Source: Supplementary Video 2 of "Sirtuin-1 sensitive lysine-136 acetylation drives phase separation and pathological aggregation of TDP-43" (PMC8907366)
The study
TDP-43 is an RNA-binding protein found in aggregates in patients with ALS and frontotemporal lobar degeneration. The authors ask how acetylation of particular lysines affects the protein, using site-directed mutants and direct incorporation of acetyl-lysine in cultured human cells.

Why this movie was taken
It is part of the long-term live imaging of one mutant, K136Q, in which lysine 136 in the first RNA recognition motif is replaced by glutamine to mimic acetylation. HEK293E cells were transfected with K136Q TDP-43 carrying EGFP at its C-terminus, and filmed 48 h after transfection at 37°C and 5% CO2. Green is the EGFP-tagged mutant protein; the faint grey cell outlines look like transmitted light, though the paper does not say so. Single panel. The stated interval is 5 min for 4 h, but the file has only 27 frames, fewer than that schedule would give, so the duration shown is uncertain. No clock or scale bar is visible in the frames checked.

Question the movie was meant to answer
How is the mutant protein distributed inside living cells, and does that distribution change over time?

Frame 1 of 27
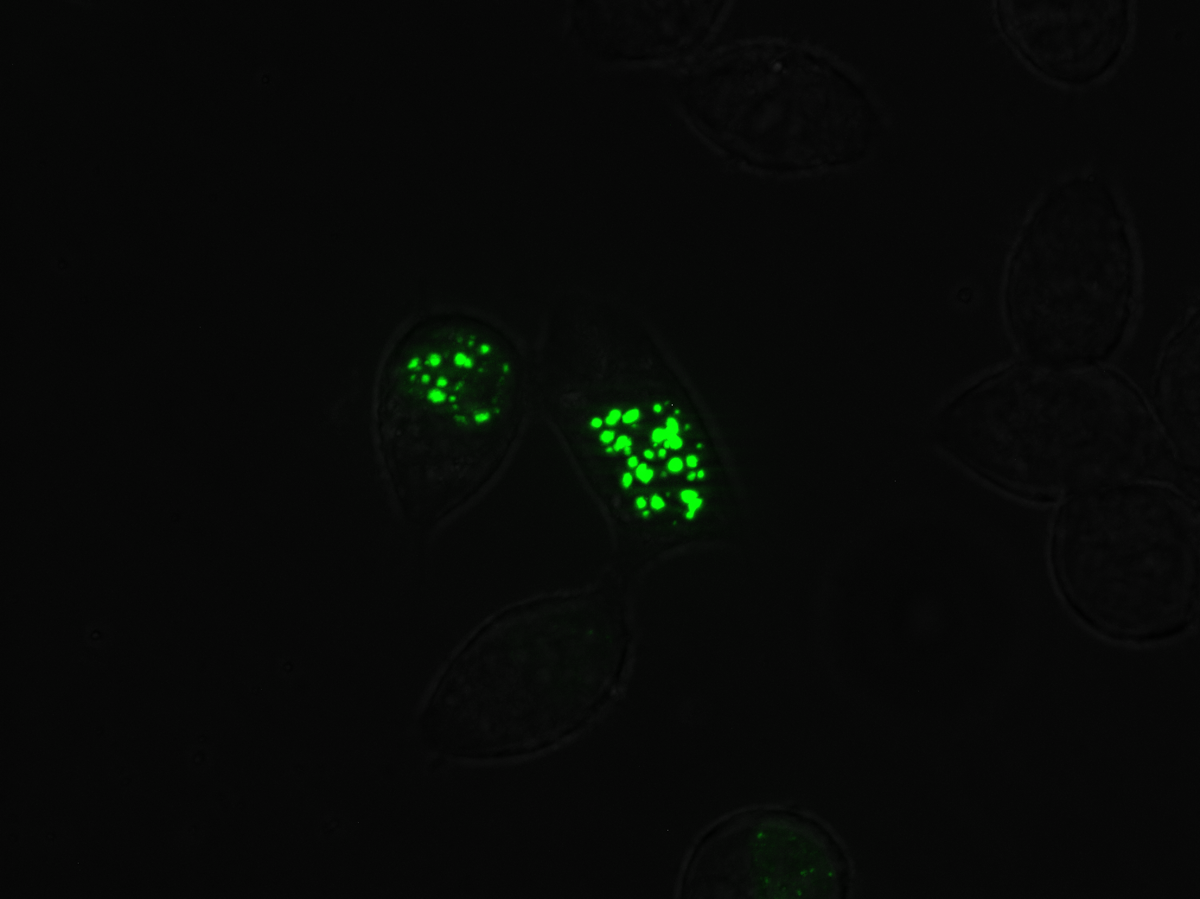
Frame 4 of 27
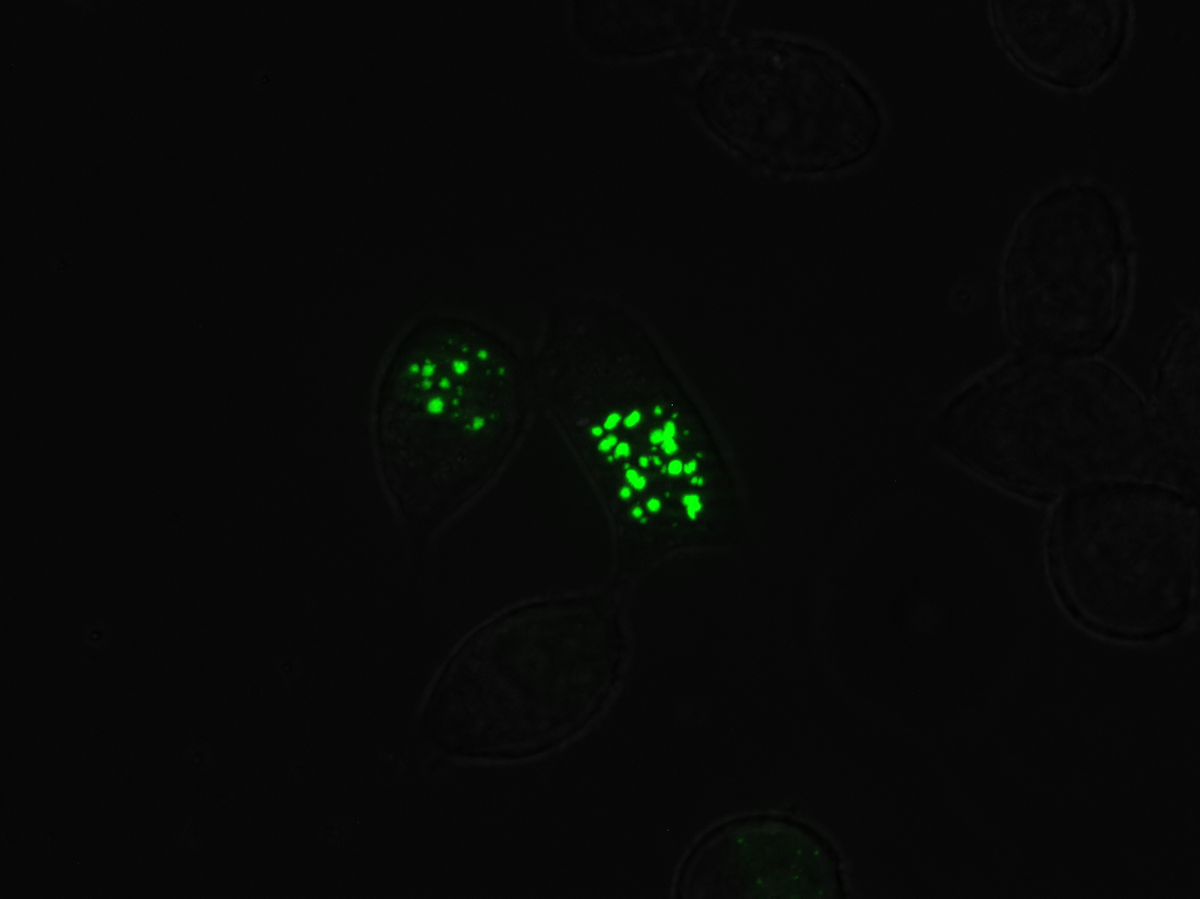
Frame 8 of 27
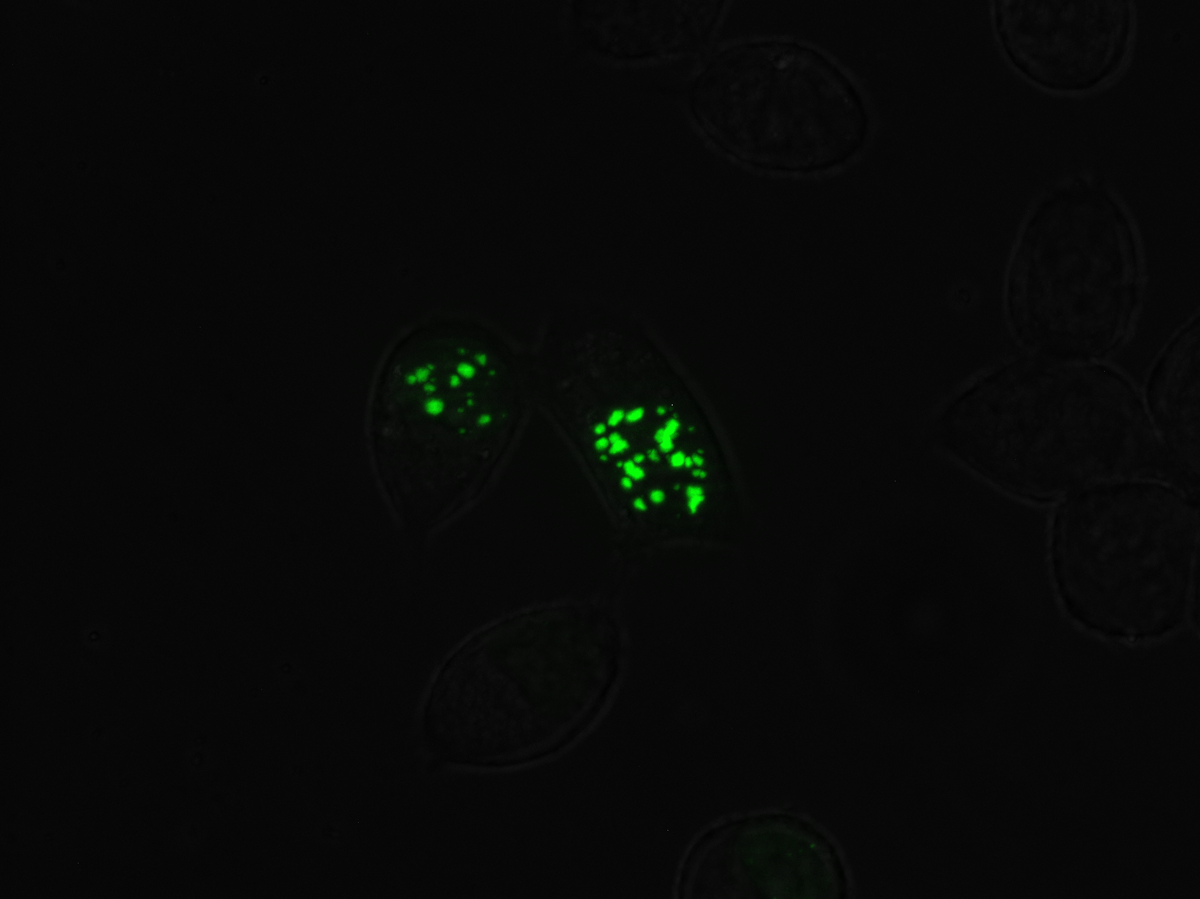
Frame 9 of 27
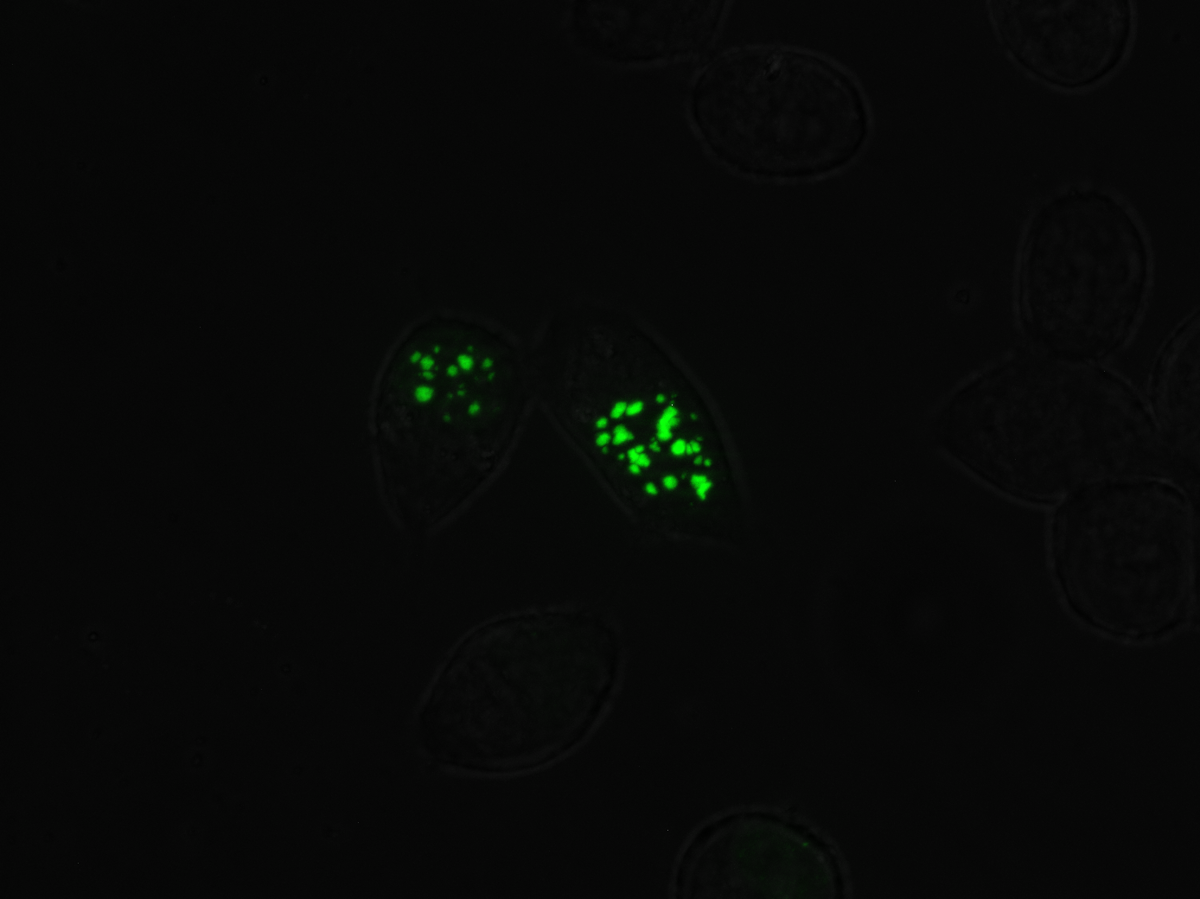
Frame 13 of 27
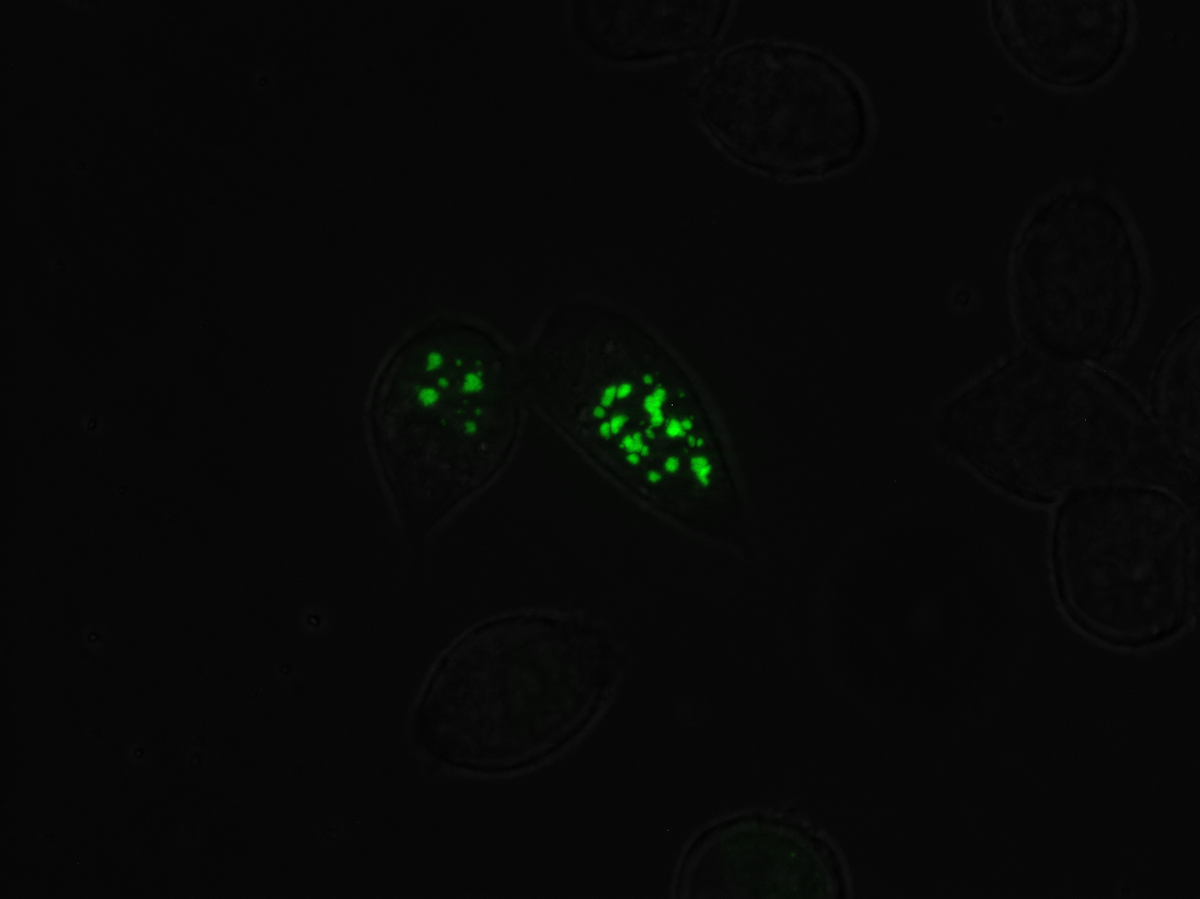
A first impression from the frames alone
K136Q condensates touch for most of the movie without relaxing into one round body. Seen: the central mass is lobed at frame 1, looks almost continuous around frame 8, shows lobes again by frame 13 and is still an irregular column at frame 27. The clover tightens and loosens but stays lobed to about frame 25. The upper-left foci stay side by side until the outer one fades. Known: fluid droplets this small normally round up within seconds to minutes. Inference: the bodies may be viscous or gel-like, have a surface that resists fusion, or be fluid but separated by chromatin. Limits: this is one focal plane, the early frames are saturated and the true interval is uncertain, so overlap in depth can look like contact.

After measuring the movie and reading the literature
Some mutant TDP-43 clumps stay elongated
In one living cell, 5 of 13 trackable clumps of mutant TDP-43 stayed elongated instead of rounding up like fluid drops, which fits the source paper's own sign that large clumps are nearly solid, though other clumps were round or became rounder.

What cannot be shown comes first. One focal plane cannot prove contact, and I counted no event in which two separate bodies met and then failed to round. Bleaching of these bodies, a chromatin label and a wild-type movie are missing, so the cause is untested.

TDP-43 carrying K136Q gathers into bright bodies in the nucleus. A small fluid body should round up soon after fusing (established knowledge). Tracking all bodies the same way over frames 9-22, 5 of 13 in the bright cell stay clearly elongated; in the dim neighbour it is 0 of 1, a large round body. Against a general rule, 3 of the 13 become significantly rounder, and one becomes longer.

The central mass is the best case. Its aspect ratio is 2.26 early and 2.32 late, with no trend, while an isolated focus stays at 1.02-1.17. Yet its resolved lobes are joined by shallow saddles, so it looks like one irregular body rather than several touching. The early 'smooth then lobed' story is mostly clipping wearing off. The clover goes against the reader: it rounds from 1.73 to 1.23. The upper-left pair keeps a valley for most of the span, so contact is not shown, although its members are each elongated.

Movie 3 also contains elongated bodies, 3-7 of 12-19 per frame in one nucleus, but I did not track them singly, so persistence is not repeated. It contains a counterexample as well: a large smooth sphere that takes up small contacts. Movie 1 is too short and clipped.

The best explanation, at about 50%, is that some large bodies relax very slowly or are arrested. The support is mostly the paper's own: bodies of at least 1 um do not recover after bleaching and are called likely solid. By inferred scale the central mass exceeds that size. Chromatin restraint and overlap in depth remain open.

The paper describes the videos as showing fusion. In the text I read, Fig. 5, and the reviews, rounding is not measured, although a reviewer asked which puncta fuse. Irregular, non-recovering nuclear bodies are already known for another RNA-binding-deficient TDP-43, and hardening that outruns fusion is a modelled route to such shapes.

What remains is modest: in one cell, some mutant bodies stay elongated while others round, a shape-based sign consistent with the solid state already proposed.

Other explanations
1. Chromatin or another scaffold shapes or separates fluid bodies (about 20%). For: four of five sampled distances change by less than about 6 px in frames 9-21; chromatin is modelled to retard nucleolar coalescence. Against: does not by itself explain the paper's absent FRAP recovery. Untested; no chromatin label.
2. Overlap in depth, unresolved neighbours and focus change (about 25%). For: one plane; the cell rounds and shifts from about frame 21; the clover's shape depends on threshold and neighbours. Against: the same column persists about 20 frames with shallow saddles, though stacked bodies could give this too.
3. Display clipping or thresholding alone (below 5% for the central mass). It explains the early smooth-then-lobed look, not elongation in unclipped frames 16-26 beside a round control.
4. A surface that resists fusion (below 5%). Nothing here tests it.

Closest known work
Nearest in biology: PMC13081914 (passages read): RNA-binding-deficient TDP-43 2KQ becomes irregular under proteasome inhibition or XPO1 overexpression, and in the latter does not recover in FRAP (gel-like); liquid anisosomes fuse. Same link of irregular shape and gel state; differs in mutant and in being induced by treatment.
PMC8907366 (source, passages read): same mutant; solid-like by FRAP, movies described as fusing; no shape relaxation measured.
PMC8924231 (passages read): simulations where maturation faster than fusion leaves aspherical condensates; not TDP-43 in cells.
PMC11109982 (passages read): WT and G294V droplets in zebrafish neurons rapidly fuse and separate; reduced RNA binding gave faster recovery, a contrast with K136Q.
PMC10023653 (passages read): acetylation-mimic and RNA-binding-ablated nuclear assemblies with FRAP; no fusion-shape kinetics in the passages.
PMC8613291 (passages read): chromatin slows nucleolar coalescence; supports rival 1.
PMC5517419 (passages read): K145Q nuclear foci; no fusion kinetics in the passages.
PMC11788481 (abstract only): slow sticker exchange arrests fusion.
LEFT AS NEW: only the time course showing that 5 of 13 K136Q bodies in one live cell stay elongated.

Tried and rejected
Rejected claim: that condensates in general touch without relaxing (clover rounds, pair not in shown contact, 3 of 13 round up). Stripe check by Fourier transform gave only scattered single-frame peaks, e.g. frames 19 and 21, so fine texture is not relied on. A fixed cell-wide threshold merged neighbours, so local thresholds were used. Zoomed strips drifted off target in several frames. Two left-side foci that merge at frame 11 separate at 15: a threshold effect. Fig. 5d panels resemble movie 3 frames 1, 3 and 4 by eye, not equally spaced, so no fusion time is derived. Lumpiness in movie 3 judged from peaks per body is weak, since solidity there is 0.92-0.94. In the dim cell only 1 body passed the tracking criteria, so it hardly tests the claim.

